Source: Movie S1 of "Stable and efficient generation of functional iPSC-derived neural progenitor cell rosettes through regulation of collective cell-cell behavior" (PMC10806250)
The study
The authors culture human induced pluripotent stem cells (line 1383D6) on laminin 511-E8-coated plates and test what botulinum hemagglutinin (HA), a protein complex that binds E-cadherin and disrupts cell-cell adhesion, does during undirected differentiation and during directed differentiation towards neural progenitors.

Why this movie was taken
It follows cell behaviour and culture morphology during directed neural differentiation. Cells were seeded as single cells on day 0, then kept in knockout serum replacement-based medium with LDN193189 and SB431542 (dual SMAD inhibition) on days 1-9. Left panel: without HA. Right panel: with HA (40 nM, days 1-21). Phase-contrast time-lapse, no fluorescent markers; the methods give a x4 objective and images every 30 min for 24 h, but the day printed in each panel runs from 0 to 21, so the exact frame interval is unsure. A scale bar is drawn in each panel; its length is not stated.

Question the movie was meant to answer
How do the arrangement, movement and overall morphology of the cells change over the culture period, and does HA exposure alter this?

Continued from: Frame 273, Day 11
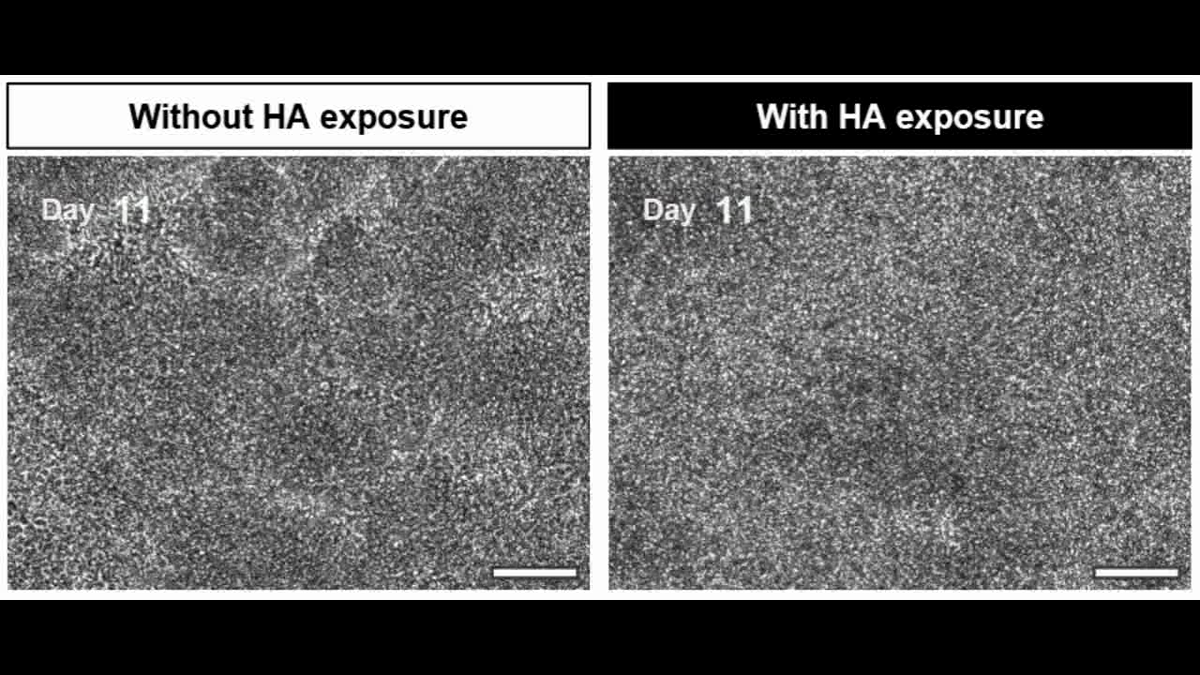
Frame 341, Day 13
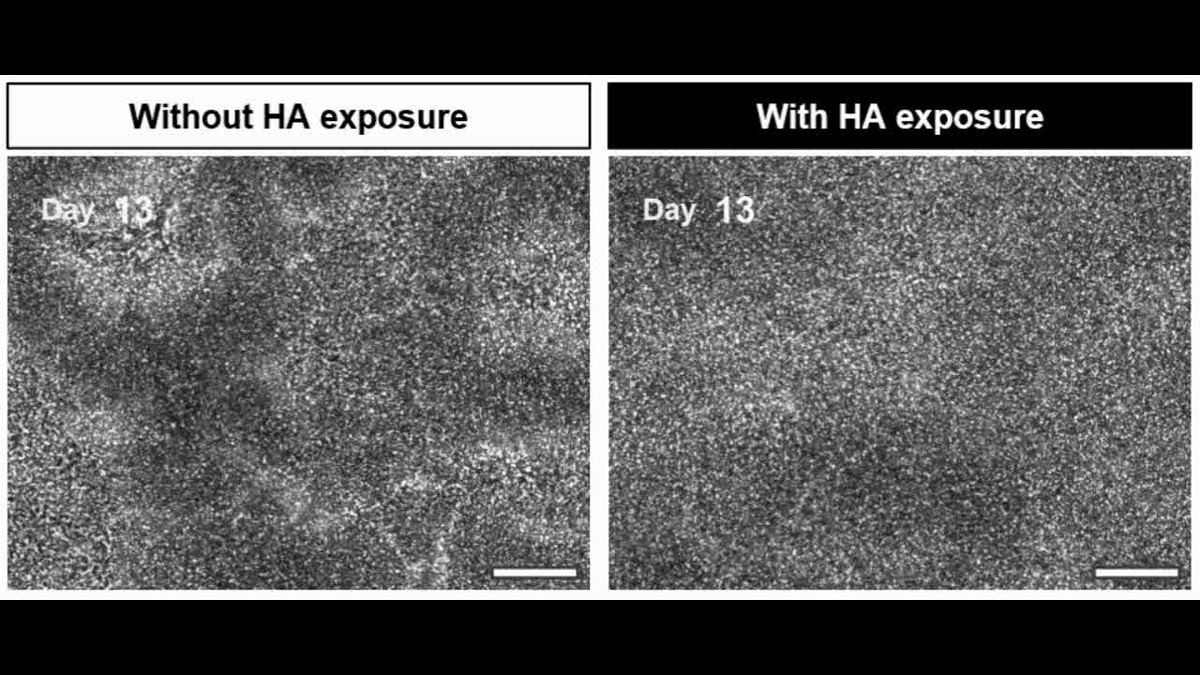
The culture without HA keeps sorting into thick and thin territories, but their borders are moving. On day 11 its bright ridges briefly sharpen at the daily medium change and then soften again, so that sharpening is probably optical. Cells around one patch near the upper edge line up like spokes, as if pulled toward a contracting centre or tilted on a slope. Through days 12 and 13 this patch spreads into a broad, rounded mound and a darker fine-grained zone deepens beside it. The narrow ridge lower down stays clear through day 12 and softens on day 13, while a new branching ridge forms beyond its far end. Continued crowding under actomyosin tension, with neighbours still coupled, probably drives this slow regional rearrangement.

The rounded area I called persistent on day 11 has now largely lost its outline, so it was not a fixed domain.

The HA-treated sheet stays evenly grained, with only broad, soft shading. Its small bright patch fades on day 12, which fits a transient disturbance. Whether this smoothness still reflects blocked E-cadherin, or an earlier effect preserved after cadherin switching, cannot be told here.

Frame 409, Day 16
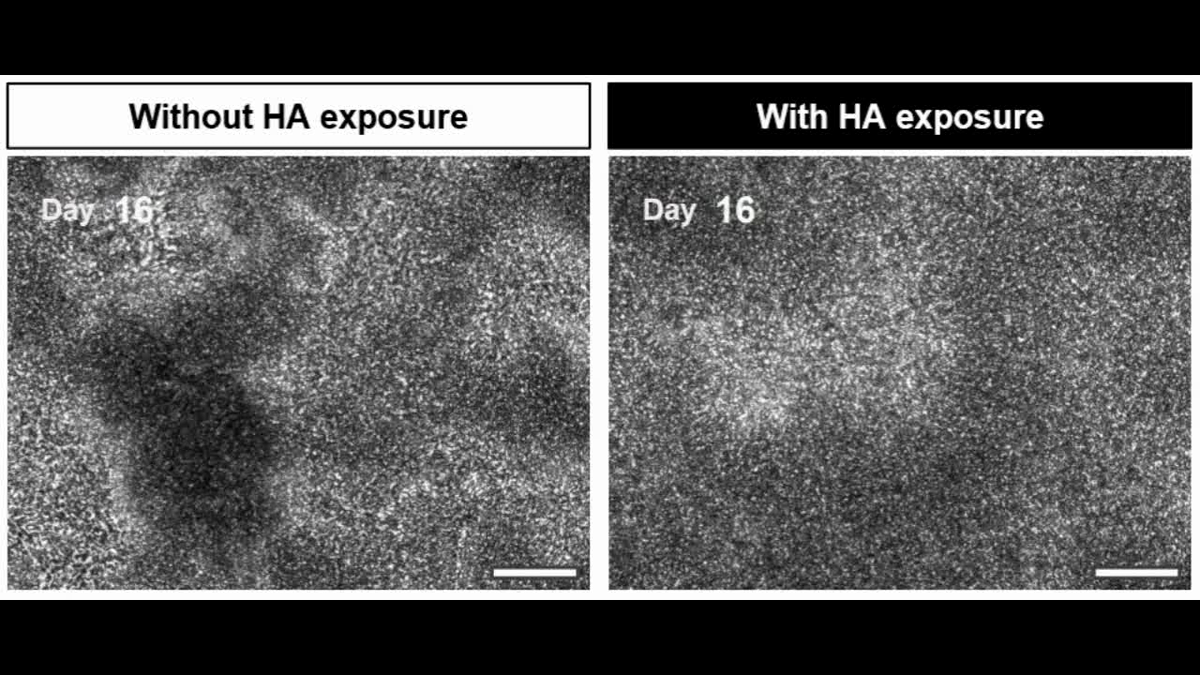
The culture without HA is concentrating its tissue into a more sharply bounded domain. The darker zone beside the upper mound deepens steadily from day 13 to day 16, its core falling from about 70% to 40% of the surrounding brightness, and its branches draw into one main body flanked by brighter tissue, with a paler arm still reaching up from it. A smaller dark zone on the far side also deepens. Such slow, local change fits sustained proliferation and actomyosin-driven gathering of coupled cells better than a medium change. The deepening shade, with fine grain inside, may mean that tissue here is thickening or layering and scattering more light, so my earlier equation of bright areas with thick ridges is uncertain; thinning or tilt remains possible. The narrow lower ridge, still sharp on day 14, fades unevenly by day 16, so its tension or fold probably relaxes.

HA-treated tissue also becomes less even: a broad brighter area strengthens above a darker one, but their borders stay diffuse. HA exposure therefore seems to accompany weaker, more gradual regional sorting rather than none.

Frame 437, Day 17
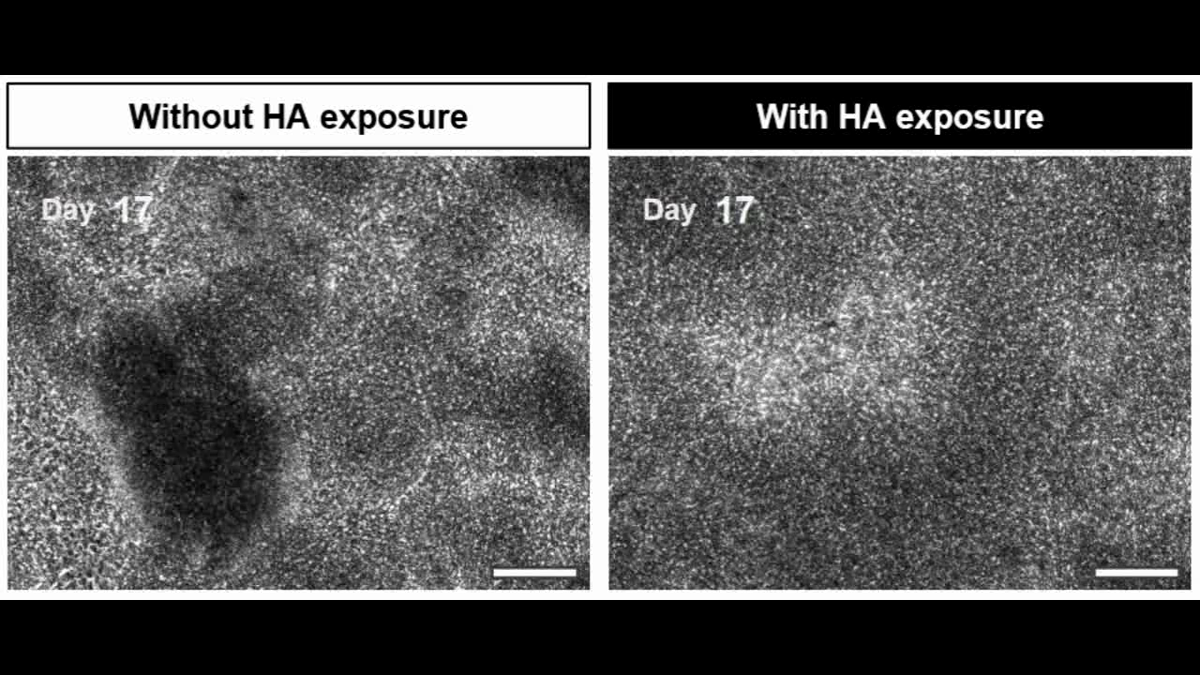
The culture without HA is consolidating its dark domain into a better-bounded, two-lobed mass. From day 16 to day 17 the body darkens steadily, from about 40% to 27% of the surrounding brightness, its flanks smooth, and a bright rim sharpens along them. Its footprint and elongation hardly change, and its lower end stays ragged, so it is not yet shrinking or rounding into a ball. Darkening over an unchanged area supports local thickening or layering over thinning, while the smoother edge fits a cohesive tissue in which cadherin adhesion and actomyosin tension shorten the exposed border. Proliferation within the mass, or cells drawn in from the sides, could supply the extra thickness. By now N-cadherin may supply much of the adhesion, though this is unseen. The upper arm remains paler than the main body. The mottled mound above evens out, perhaps as its cells flatten or are drawn toward the mass.

HA-treated tissue shows no comparable condensation. Its bright area strengthens at the day 16 medium change, fades and returns with little net change, so sorting there remains weak.

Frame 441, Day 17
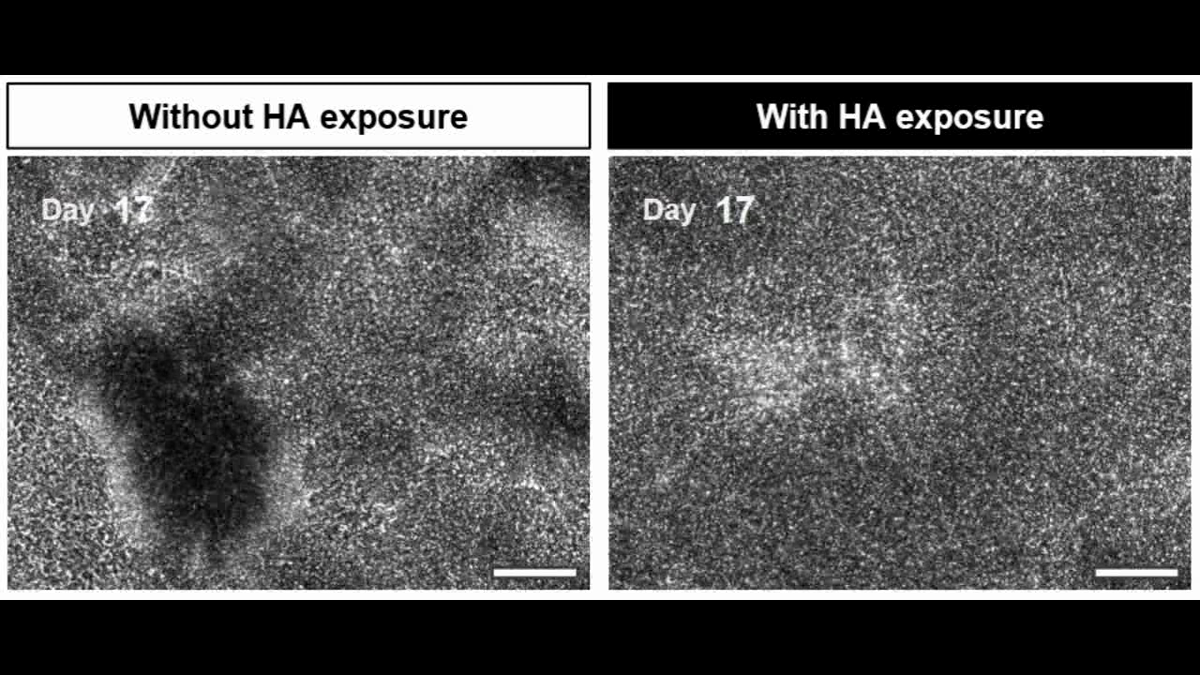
Neither tissue shows a lasting change over these few hours; both respond to a daily medium change and are still settling. In the first image after it, the mass without HA looks much darker and the HA culture becomes hazier, while both fields shift. This darkness reverses by the next image, faster than tissue can thicken and thin, so it is probably optical, and darkness in any single image is a poor measure of thickness.

The mass then appears about 13% smaller in outline than before, with its flank facing the centre of the field moved inward and its bright rims broader. The same apparent shrinkage followed the previous day's change and was regained, so it is not good evidence of continuing condensation. Fluid flow, cooling or fresh medium could make a cohesive tissue contract for a while, but altered phase contrast at its sloping edge could look similar. The two lobes, the notch beside the paler arm and the ragged lower end remain. The curved lower ridge also softens.

With HA, the bright area shrinks to two faint, diffuse patches and the sheet looks more even. Because this too follows the handling step, it does not show that regional sorting is reversing. Still no compact mass forms.

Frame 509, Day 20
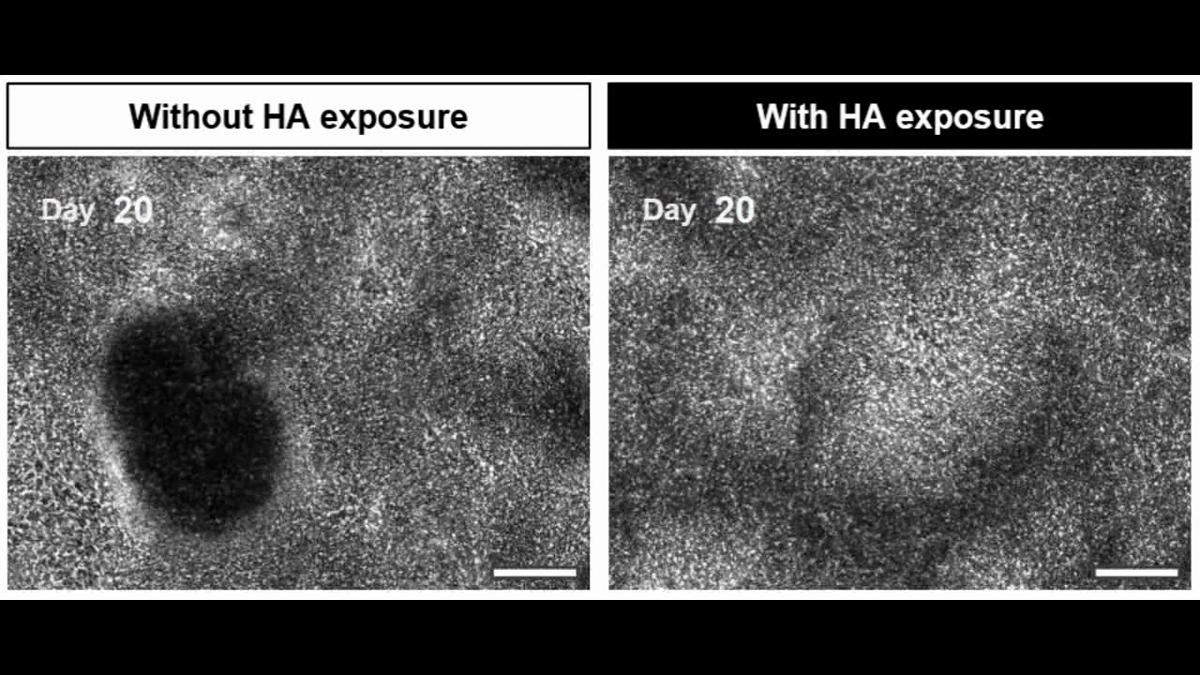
The culture without HA is rounding its condensed tissue into a sharply bounded, two-lobed aggregate. From day 17 to day 20 the ragged lower end smooths, the paler upper arm recedes from the outline, and the body becomes stouter, its length falling from about 1.7 to 1.5 times its width. The interior darkens day after day, from about 25% to 14% of the surrounding brightness, which fits thickening better than a brief focus shift. Cohesion and actomyosin tension probably minimise its surface, with N-cadherin perhaps now holding the cells together. Its outline shrinks by more than a tenth after each daily medium change and recovers within about half a day, so over days the footprint stays the same; growth or cell recruitment must therefore go into height or balance compaction. The surrounding sheet becomes more even.

HA-treated tissue recovers its two bright patches after the day 17 medium change and then sorts more clearly: from day 19, one patch broadens into a bright domain, bordered by a curved darker band, and paler areas also appear near the lower edge. Renewed cohesion through HA-insensitive N-cadherin could contribute, but the borders remain diffuse and no compact mass forms.

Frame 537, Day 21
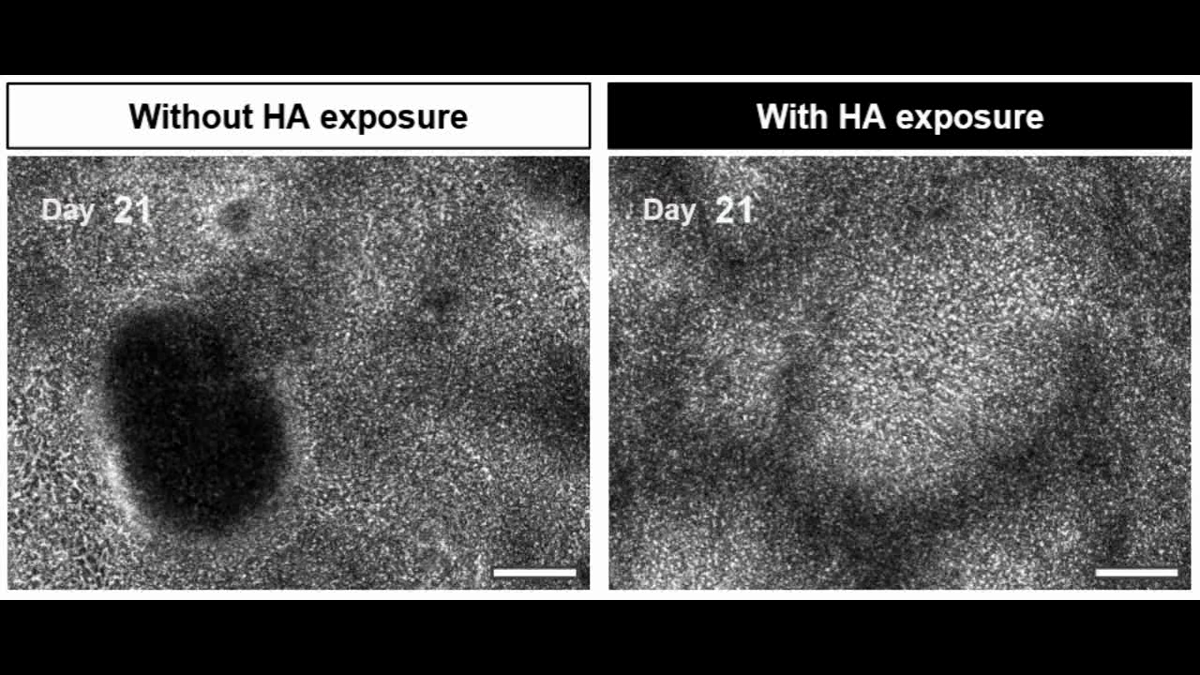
The culture without HA ends with its condensed tissue almost unchanged in form: it stays two-lobed, grows only slightly in outline and darkens a little more. The cleft beside the paler inner side of the upper lobe is still present, so cohesion and actomyosin tension have smoothed the outer edge without fusing the lobes into one oval. The outline shrinks by about a tenth after the day 20 medium change and recovers, as on earlier days. Two small dark spots, one above the mass and one across the field, become distinct again after fading. Both were already faintly visible by day 19, so they are not new; they may be small local condensations, though debris or dying cells could look similar.

HA-treated tissue keeps sorting on a broader, shallower scale. Its bright domain narrows briefly after the same medium change, then widens outward as the dark band along its flank retreats, while the neighbouring patch dims. The narrowing is therefore probably a response to handling, or focus, whereas the widening continues to day 21.

By day 21, HA exposure accompanies a more continuous sheet rather than a compact aggregate, consistent with early E-cadherin disruption limiting tension build-up. One field per condition cannot establish that cause, and neural identity remains untested.

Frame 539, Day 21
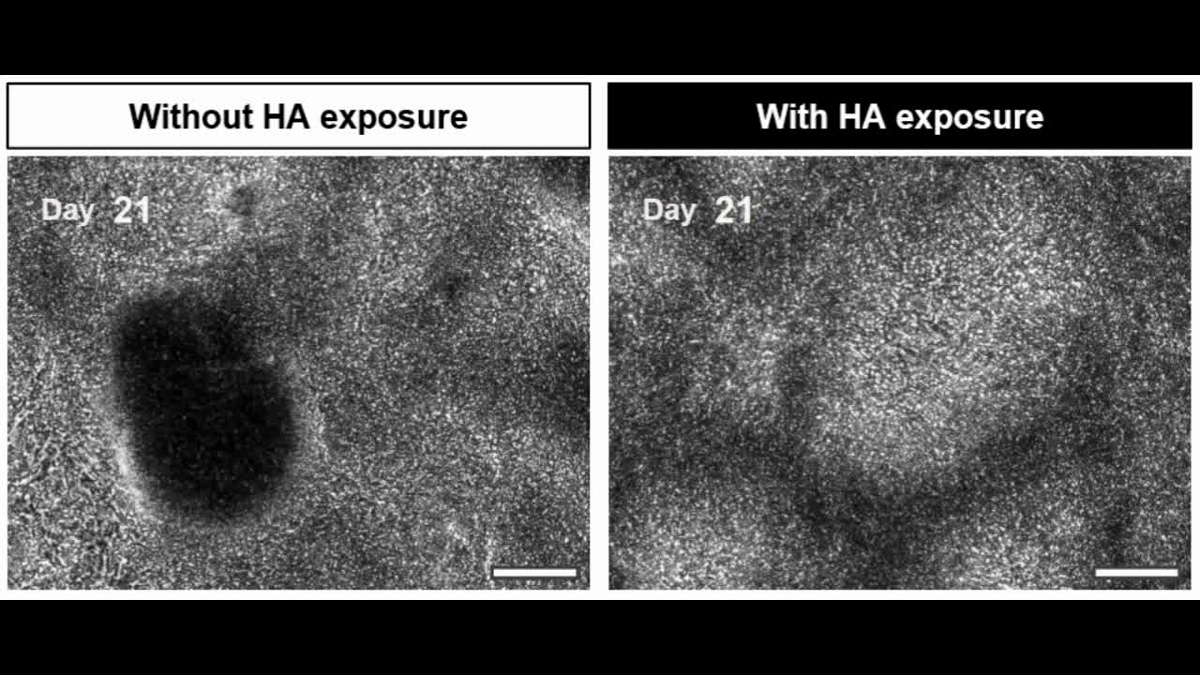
Neither culture changes its organisation over this last short interval, so the two tissue forms reached by day 21 are stable on this timescale. Without HA, the condensed mass keeps its size, darkness and bright flank. It moves slightly, and the two small dark spots move with it. The HA culture shifts at the same moment and by a similar amount, as both do once a day, so the plate was probably moved for a medium change and the aggregate did not migrate. The spots travel with the tissue through this, which makes freely floating debris less likely, though attached dying cells remain possible.

The notch between the lobes is still visible and the upper lobe's inner side looks paler, so fusion, if under way, is slow or incomplete.

With HA, the broad bright domain and its diffuse dark border persist, and the tissue still forms no compact mass.

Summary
Laminin 511-E8 anchors the iPSCs, while cadherin junctions and actomyosin let neighbours pull on one another. HA should weaken the E-cadherin part of this coupling. On day 0 round single cells attach, spread and gather into islands. They draw into cords, opening more bare substrate at first, then fill in to nearly confluent sheets by day 2, sooner with HA.

By day 3 the untreated cells crowd into bright clusters separated by flatter cells, whereas HA-treated cells form a more even mesh with distinct outlines. The clusters are cut back in one step each day and regrow, more weakly from day 5. Crowding, probably through proliferation, turns both cultures into dense, fine-grained sheets by day 8.

Without HA, broad domains then form and shift. From day 13 one darkens, and from day 16 to day 20 it becomes a smooth-edged, two-lobed mass that grows darker without a larger footprint and persists to day 21. With HA, the tissue stays continuous, developing only broad, diffuse domains, most clearly after day 18. Cohesion and tension probably drive condensation. Both fields jump together about once a day throughout, so the accompanying sudden changes in brightness and outline probably reflect medium changes.

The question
The movie answers partly. It shows clearly that arrangement changes from single cells to a sheet (days 0-2), then to a crowded sheet (days 3-8), then to regional domains (days 11-21). The two fields differ on day 3 (clusters versus even mesh), look more alike on day 8, and diverge strongly on days 17 and 21 (compact mass versus diffuse domains).

Movement is less well answered: early spreading and later tissue rearrangement are visible, but individual cells cannot be followed once crowded. HA as the cause is plausible but unproven, because there is one field per condition, seeding looked slightly denser with HA, and adhesion, tension and neural identity are not measured.

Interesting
1. HA-treated cells look most different around days 2-4, and the cultures converge by day 8. Cells may be switching from E-cadherin to HA-insensitive N-cadherin, or crowding may simply hide the difference. Confidence is low. Daily cadherin staining, and HA given only early or only late, would separate these.

2. The two tissues answer the same daily handling differently. On days 3 and 4 clusters vanish without HA while the HA-treated field brightens; from day 16 the mass shrinks in outline by about a tenth or more after most changes and recovers within about half a day. Tension release, washed-off cells or altered optics could each explain part of this. I am confident of the timing, unsure of the cause. Imaging through a mock medium change, with and without blebbistatin, would test it.

3. HA-treated tissue still sorts after day 18, but broadly. Residual or N-cadherin adhesion may support sorting without enough tension to condense; uneven thickness or focus could also contribute. Confidence is low to moderate. Confocal height maps across many fields, N-cadherin blockade and HA washout would test this.

